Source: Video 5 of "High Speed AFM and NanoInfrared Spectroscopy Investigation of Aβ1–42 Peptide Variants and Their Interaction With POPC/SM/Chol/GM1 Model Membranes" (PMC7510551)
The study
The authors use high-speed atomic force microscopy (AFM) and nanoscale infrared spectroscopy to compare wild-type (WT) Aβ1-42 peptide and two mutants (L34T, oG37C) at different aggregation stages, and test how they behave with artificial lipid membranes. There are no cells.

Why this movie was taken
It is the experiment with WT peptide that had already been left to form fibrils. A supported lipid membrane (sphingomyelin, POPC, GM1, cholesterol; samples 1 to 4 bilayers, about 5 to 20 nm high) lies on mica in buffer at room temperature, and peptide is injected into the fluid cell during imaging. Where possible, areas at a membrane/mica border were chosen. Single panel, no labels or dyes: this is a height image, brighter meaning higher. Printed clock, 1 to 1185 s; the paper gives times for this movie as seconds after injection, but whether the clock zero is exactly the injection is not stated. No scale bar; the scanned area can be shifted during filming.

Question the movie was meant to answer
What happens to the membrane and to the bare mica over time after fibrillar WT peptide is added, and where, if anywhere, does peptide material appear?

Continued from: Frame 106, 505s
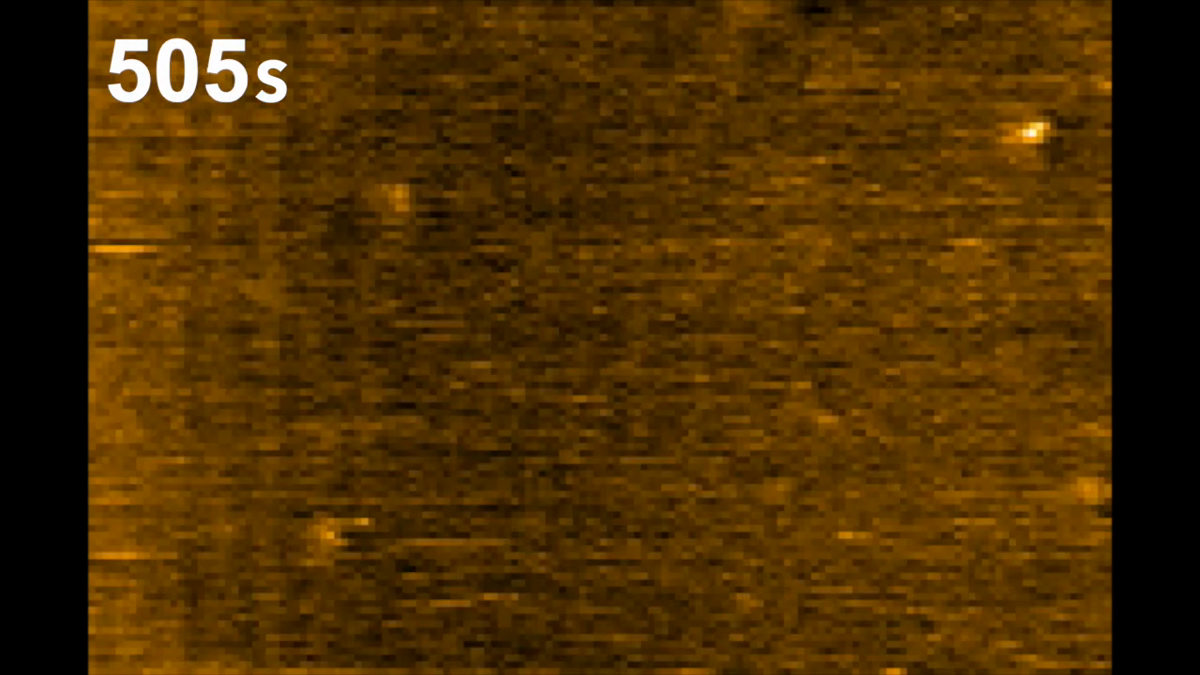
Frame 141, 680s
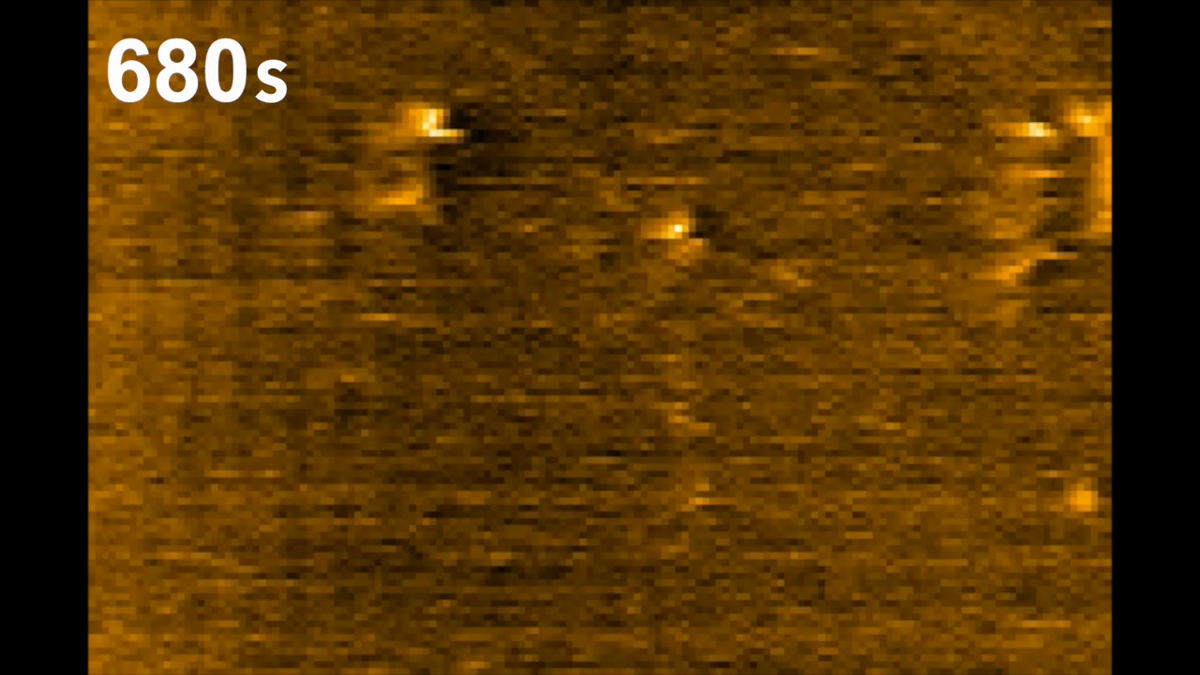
The membrane now carries larger assemblies while staying continuous, but most of the apparent gain comes from newly scanned sheet. The clump comes back into view at its edge by 525 s, which suggests it had mostly slipped out of view rather than dispersed.

At the right, the compact deposit lengthens into a short chain at 525 s, is compact again at 544 s and forms an oblique rod by 583 s. Between 564 and 603 s the clump, the small spot beside it and this rod move sideways together by roughly a quarter of the view, so the scan area shifted. The rod is then a compact spot nearer the middle, whereas a kinked, beaded chain comes in at the right, in membrane that had been out of view. Its arrival therefore cannot be dated. From 622 to 661 s the chain holds its place and shape, with at most slight thickening. A separate piece does appear beside it on previously clean membrane by 641 s and enlarges by 661 s, so some material really gathers here. Aβ aggregates or short fibrils landing would fit, perhaps helped by GM1; coalescing lipid debris cannot be excluded.

By 680 s the deposits have moved sideways by different amounts and the chain's place lies at or beyond the edge of the view, so the streaked pieces there do not show that it broke up. Weak attachment and tip pushing probably contribute. Dark flanks mainly follow tall deposits on one side, favouring tip shadow over holes.

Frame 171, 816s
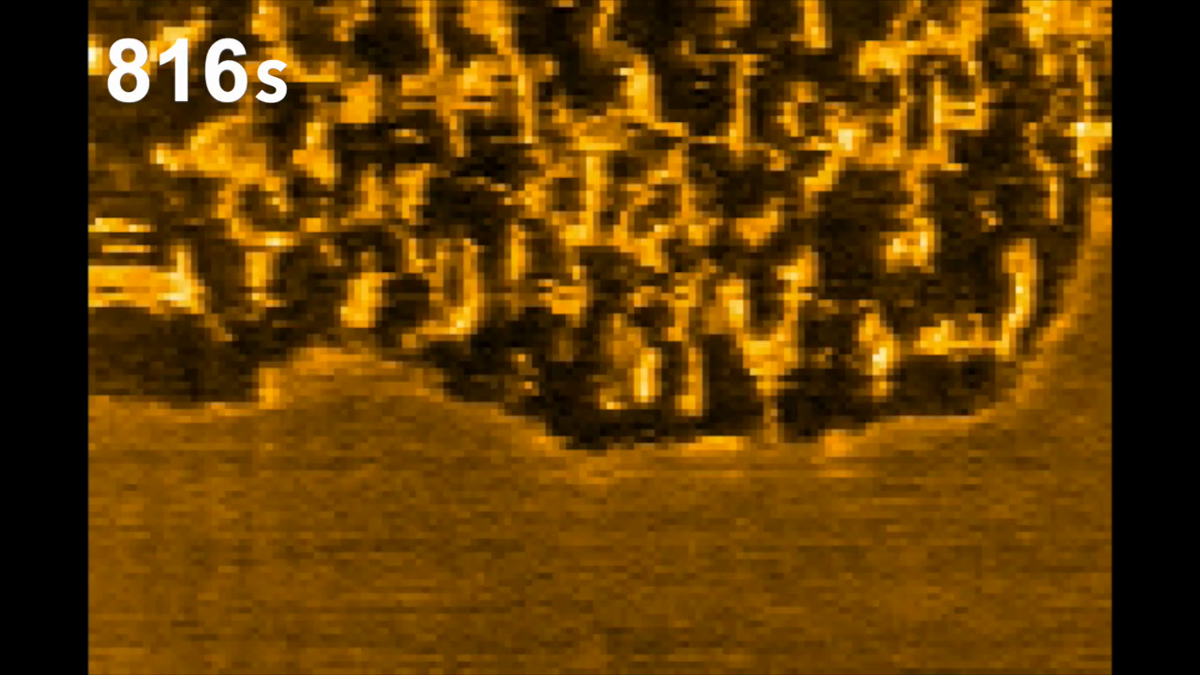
The membrane has kept its edge and remains continuous beside it, while the mica carries far more raised material than the lipid. As the scan area returns to the border, its bay and low dome match the outline last seen at 214 s to within a few scan lines, so the unwatched minutes brought no visible retreat. Tall branching ridges crowd the mica again, over about a third of it as before. Aβ aggregates adsorbing preferentially to charged mica would fit, though lipid–peptide material remains possible. A forked strand touches the lipid front in successive views, probably anchored there, and rim patches persist nearby.

On the membrane, the chain and its pieces slide out at the edge of the view by 719 s, so their fate is unknown. One deposit is a rod at 719 s, compact at 758 s, a rod again at 777 s and compact at 797 s. Such repeated switching fits a particle or short fibril held at one point and swung by the tip, better than a fibril breaking. These deposits are now outside the view, so the clean lipid does not show their loss.

A dark patch enters at the margin of the view by 700 s, then moves with the deposits and the border until 777 s, without a tall neighbour. It is about six-tenths as deep as the step from membrane to mica, so it is a real depression rather than tip shadow. It may be a hole through part of a stack of bilayers, or one too narrow for the tip to reach its floor. It lies in newly scanned membrane, so it cannot be dated or blamed on the peptide.

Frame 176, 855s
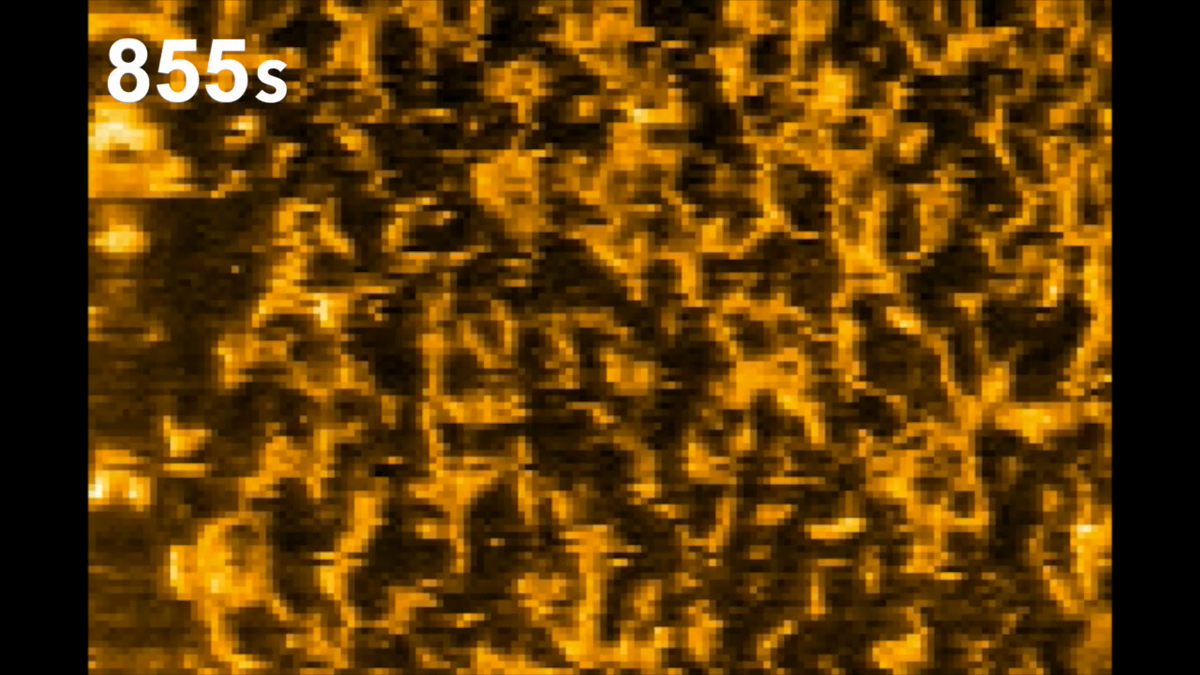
The mica is carrying a dense, interconnected network of raised material well away from the lipid. The scan area has moved off the membrane altogether, so most of this network is newly seen. Its extent shows how widely material has adsorbed, but it cannot be dated and is not evidence of growth during these 39 s. Thin strands join at nodes and enclose small loops, as crossing Aβ protofibrils or short fibrils held by charged mica would. Entangled lipid–peptide material remains possible, because height does not identify composition.

Before it left view, the lipid front kept its contour after correction for the shift, so it was neither advancing nor dissolving. The foot of the forked strand still touched the front while its upper part changed shape, which fits a fibril anchored at one end.

Beside the tall patches at the left, a broad curved clump probably persists, whereas many finer strands nearby cannot be matched. Thick assemblies therefore seem better anchored than thin ones, and a sparsely decorated strip beside the patches suggests adsorption is uneven.

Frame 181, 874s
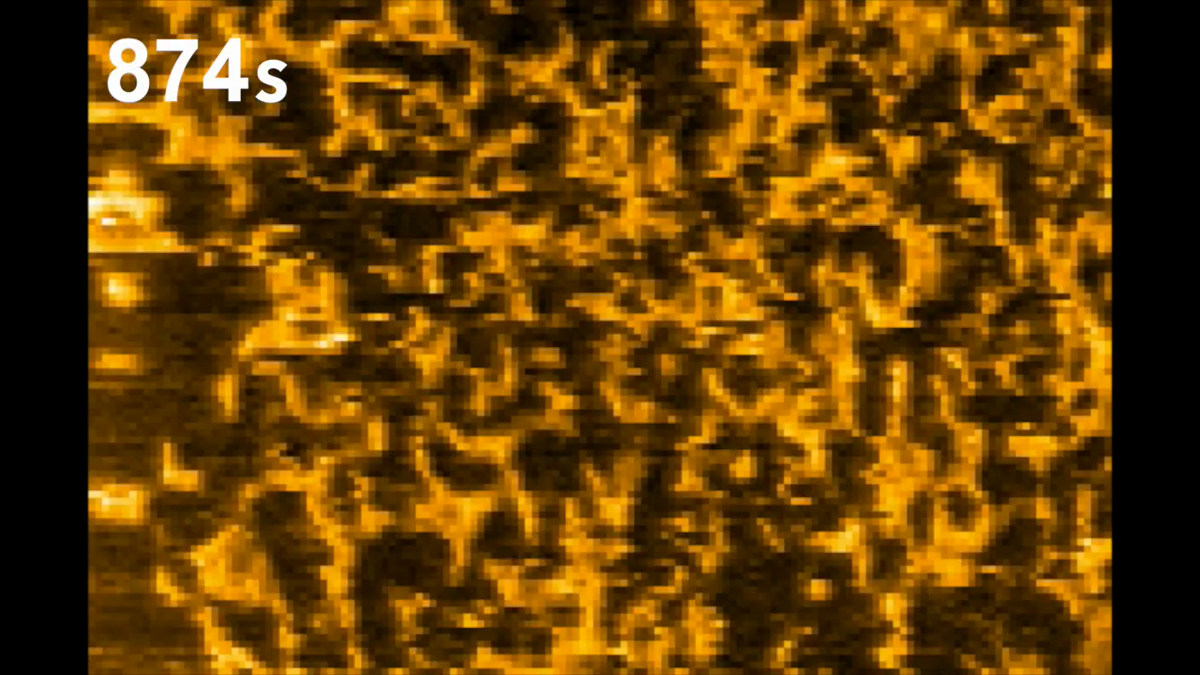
The adsorbed network on the mica keeps its overall density while its fine connections rewire within 19 s, so it behaves as partly anchored material rather than a set gel. The tall patches at the left appear closer together, with the upper ones displaced more than the lowest. The scan area probably moved while the image was being recorded, so this is not contraction.

Allowing for that, the broad curved clump, a branched node to its right and a thick bar near the right edge persist. Around them, several loops near the right edge open into hooks and separate strands, and lower down some thin strands vanish, leaving a wider clearing around one compact spot. Short Aβ fibrils held at a few points could pivot, detach and rebind this way, and the tip may help. Mobile lipid–peptide material remains possible. Neither net growth nor loss is evident, and the membrane is still out of view.

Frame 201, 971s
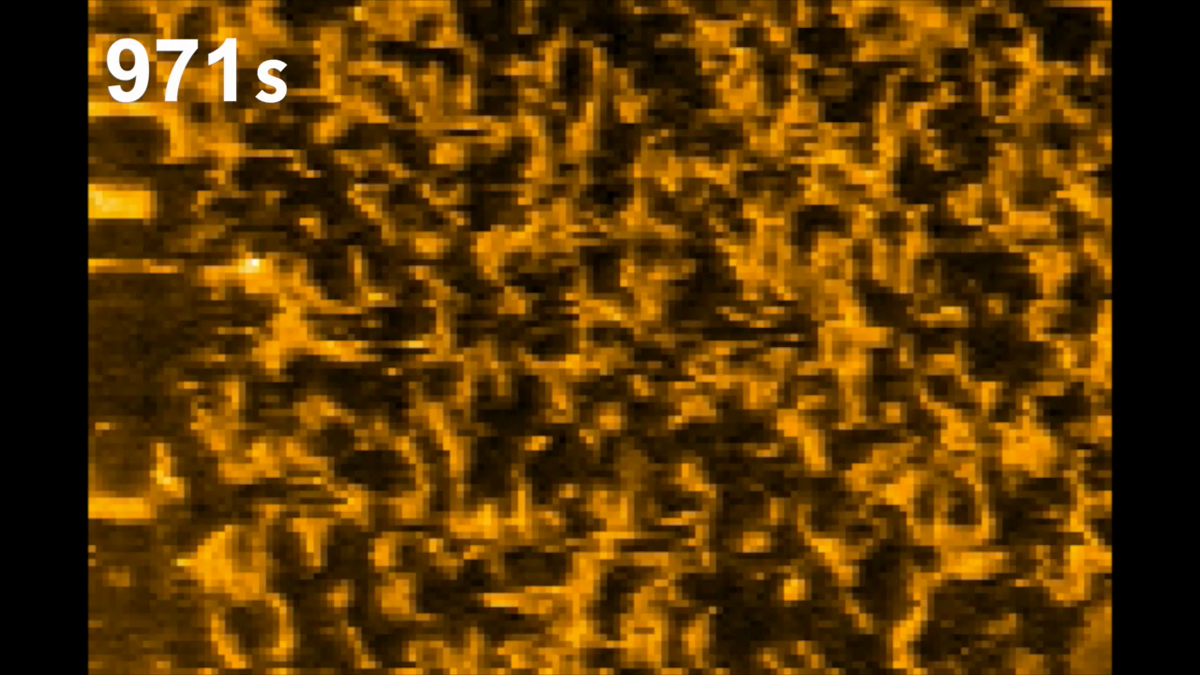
The adsorbed network on the mica keeps turning over without filling in, so attachment and release, or pivoting of anchored strands, look roughly balanced. The scan area is nearly still: the looped clump at the lower left and a small ring toward the right stay in place. The branched node beside the tall patches also holds its core, while its arms change from a broad wedge to an open loop, then to crossing and star-like forms. Short Aβ fibrils anchored at the node with mobile ends would fit, with possible tip pushing. Below the lower-left clump, two legs come together as a ring that lasts through the final views, so some contacts persist for at least tens of seconds.

The tall patches shrink: the small middle ones come and go, then are lost, so they are less fixed than first thought. They may have shed loose material or moved out of view. The smooth strip beside them remains sparsely covered. It lies in a margin that reads high on plain membrane too, so its height does not indicate a lipid layer, and why peptide is scarce there is unclear.

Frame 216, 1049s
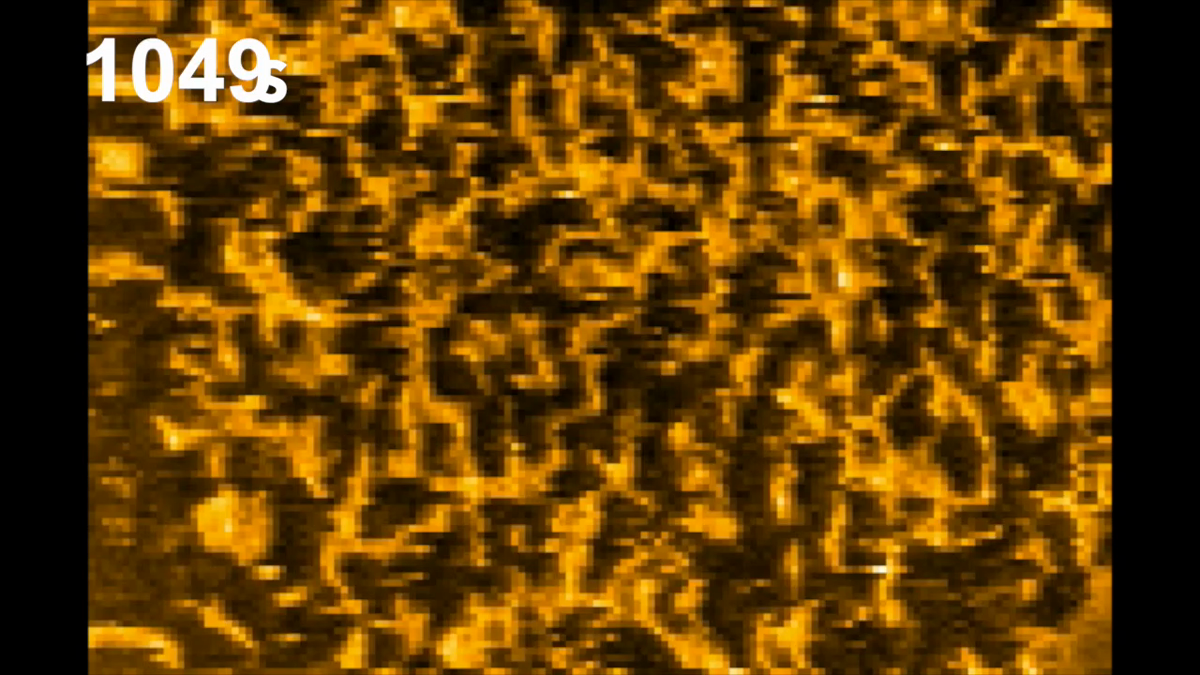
The adsorbed network on the mica keeps exchanging its connections around a few lasting anchors, with no clear net growth or loss. The lower-left clump remains compact throughout, but the ring beneath it survives only to about 1010 s, then opens and is gone by 1049 s. That contact was therefore reversible over tens of seconds. The branched node above thickens into a broad wedge by 1010–1030 s, then narrows to an oblique arm, as short Aβ fibrils gathering side by side and separating again might do. Toward the middle, a two-legged fork forms by 991 s and persists; by 1049 s it continues into a longer stem, more likely strands meeting than demonstrated fibril elongation.

The last view has shifted slightly, so common displacement is not movement of the network. The thin raised bar above the lower-left clump has disappeared, whereas the one at the bottom may simply have entered view. Tip pushing and mobile lipid–peptide material remain possible; the main membrane sheet cannot be assessed here.

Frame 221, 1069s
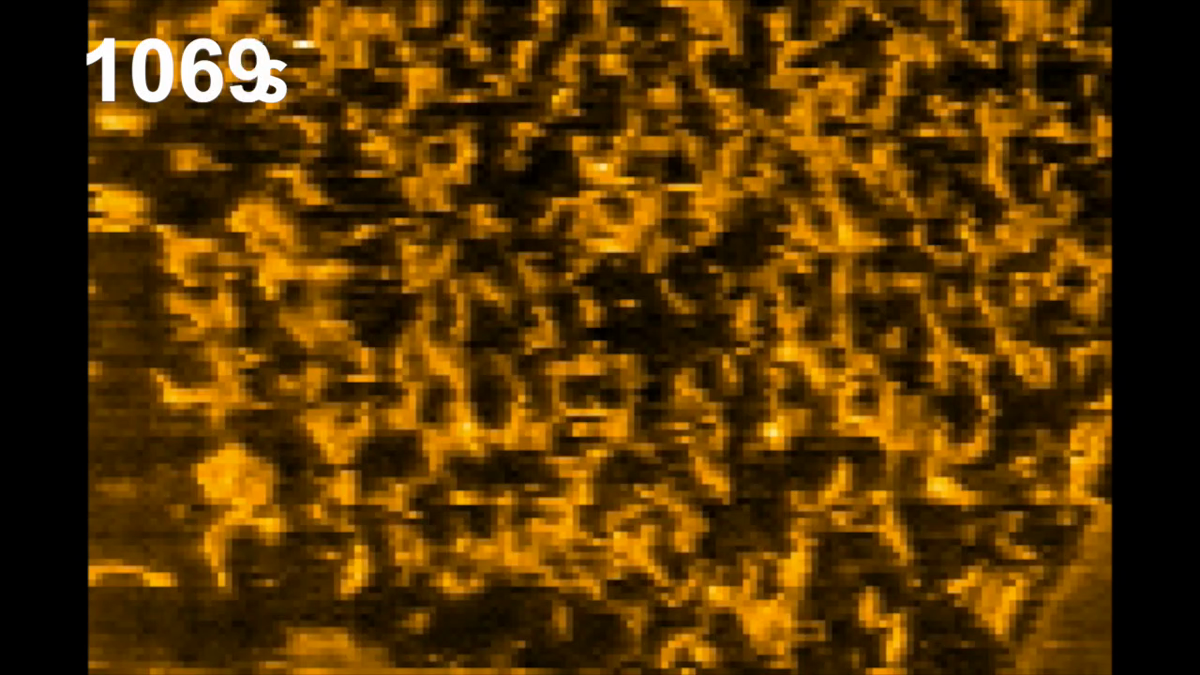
The adsorbed network on the mica holds its anchors while its looser links exchange, and its overall density is little changed. The scene has shifted mostly together by a large amount, so matches must allow for it. The two-legged fork then keeps both legs and the bright junction at their foot, so those contacts have lasted well over a minute. The longer strand below that junction shrinks to a stub, and the branched strand to its left loses its long arm and breaks into pieces, while a curved strand beside the fork now closes an oval loop. A leg has also appeared beneath the lower-left clump. Short Aβ fibrils swinging, detaching and rebinding around held points would fit, perhaps with tip pushing.

The thin bar that appeared at 1049 s persists, so it is attached. At the lower right, a smooth, straight-edged sheet has come into view, probably membrane. It appears continuous and bare, whereas raised strands crowd the mica nearby. The sparse strip along the bottom is mostly newly scanned, so it does not show clearing.

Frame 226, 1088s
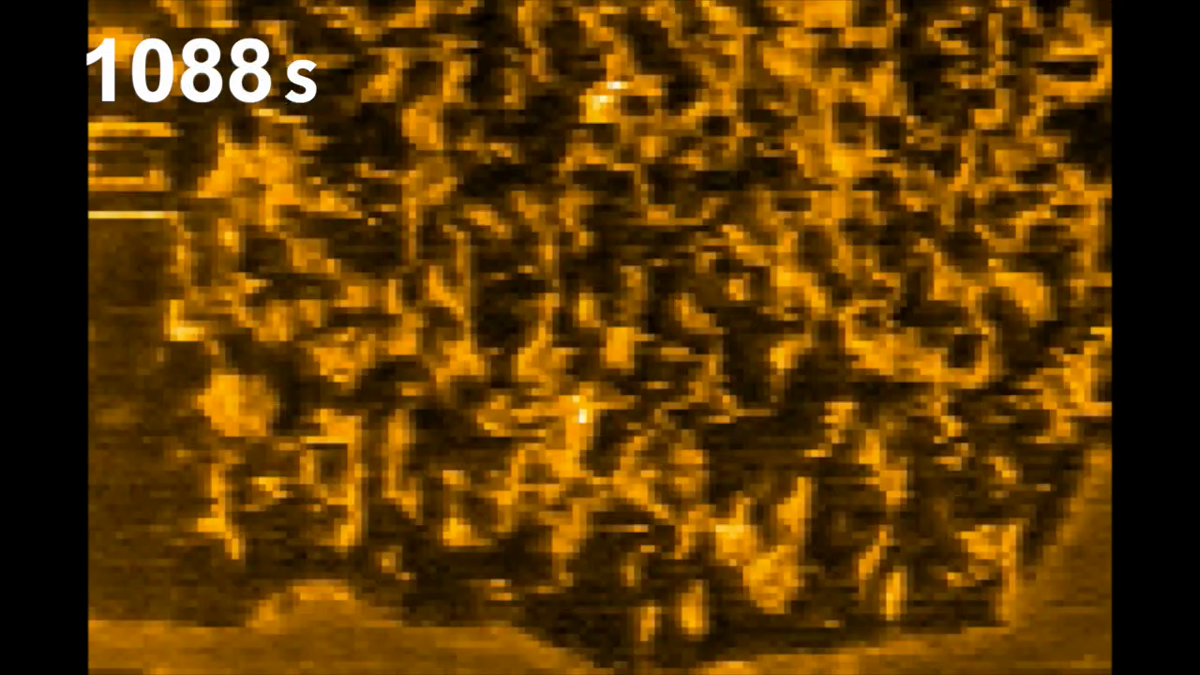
The peptide-covered mica is again bordered by intact membrane. As the scan area shifts, the smooth lipid sheet appears along the bottom and right, with a rounded bulge on one side, and no holes or large deposits are resolved on it. The bulge, bay and steep right-hand edge are those seen before, so this is the same stretch of border. After more than 1000 s it has neither dissolved nor acquired the network carried by the mica. The bulge itself has become narrower than at 836 s, its shoulder having slipped back level with the border farther left, so the lipid rim is not rigid. Beside the front lies a nearly bare strip, as in earlier border views. Lipid at the edge may hinder adsorption there.

Within the network, the lower-left clump and the small ring toward the right persist, and the triangular patch still touches the right-hand lipid edge. Right of the clump, separate strands now border a square loop, as swinging or rebinding Aβ fibrils might, perhaps with tip pushing. The thin bar below the clump is gone, so its attachment, inferred at 1069 s, was temporary.

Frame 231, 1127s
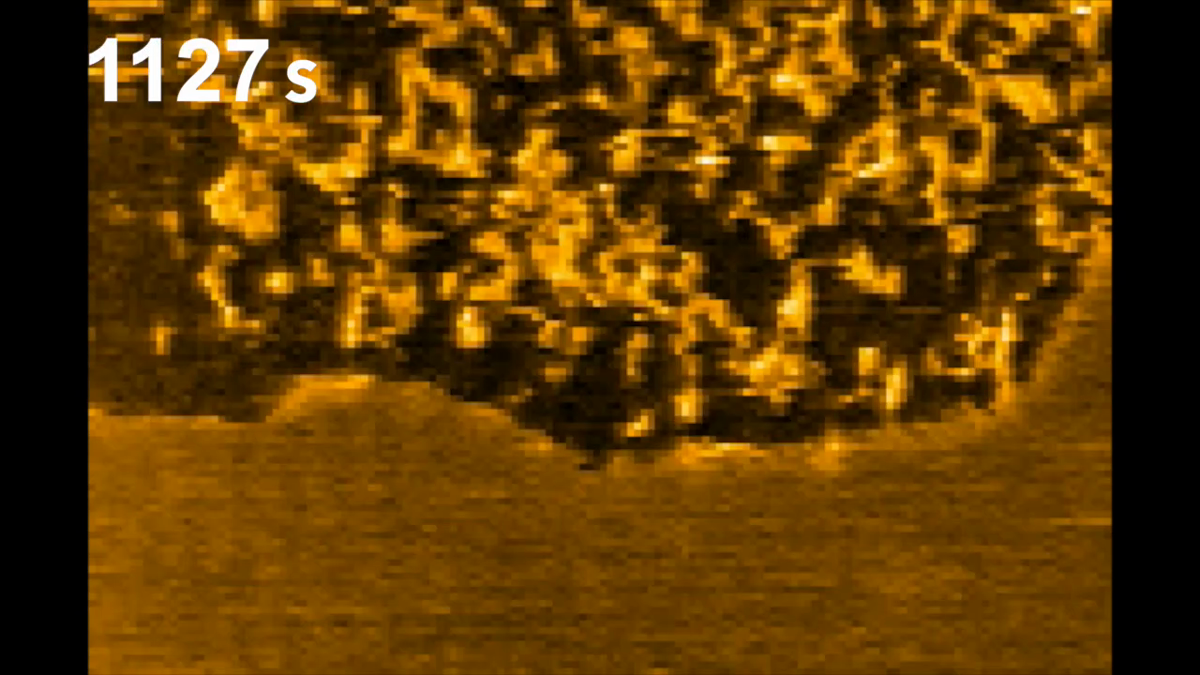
The membrane is still able to spread, but only locally. Using the lower-left clump and the triangular patch as fixed references, most of the front has barely moved, yet the concave shoulder on one side of the bulge has filled with lipid, turning a narrow bump into a broad dome. Measured against the border farther left, the shoulder gains about three scan lines by 1107 s and nearly five by 1127 s, which restores the breadth the dome had at 836 s. It resembles the early bay filling on a smaller scale, with adhesion to mica and line tension probably smoothing the border, perhaps helped by the tip. The larger stretch of sheet now in view shows no holes or large deposits, apart from raised spots along its rim.

On the mica, the right-hand ring and several thick pieces near the front persist. The square loop beside the lower-left clump has opened: its right-hand leg remains, and a loop now lies on that leg's other side. Short Aβ fibrils swinging or rebinding around an anchored strand would fit, though lipid–peptide material remains possible. The network shows no clear net growth or loss.

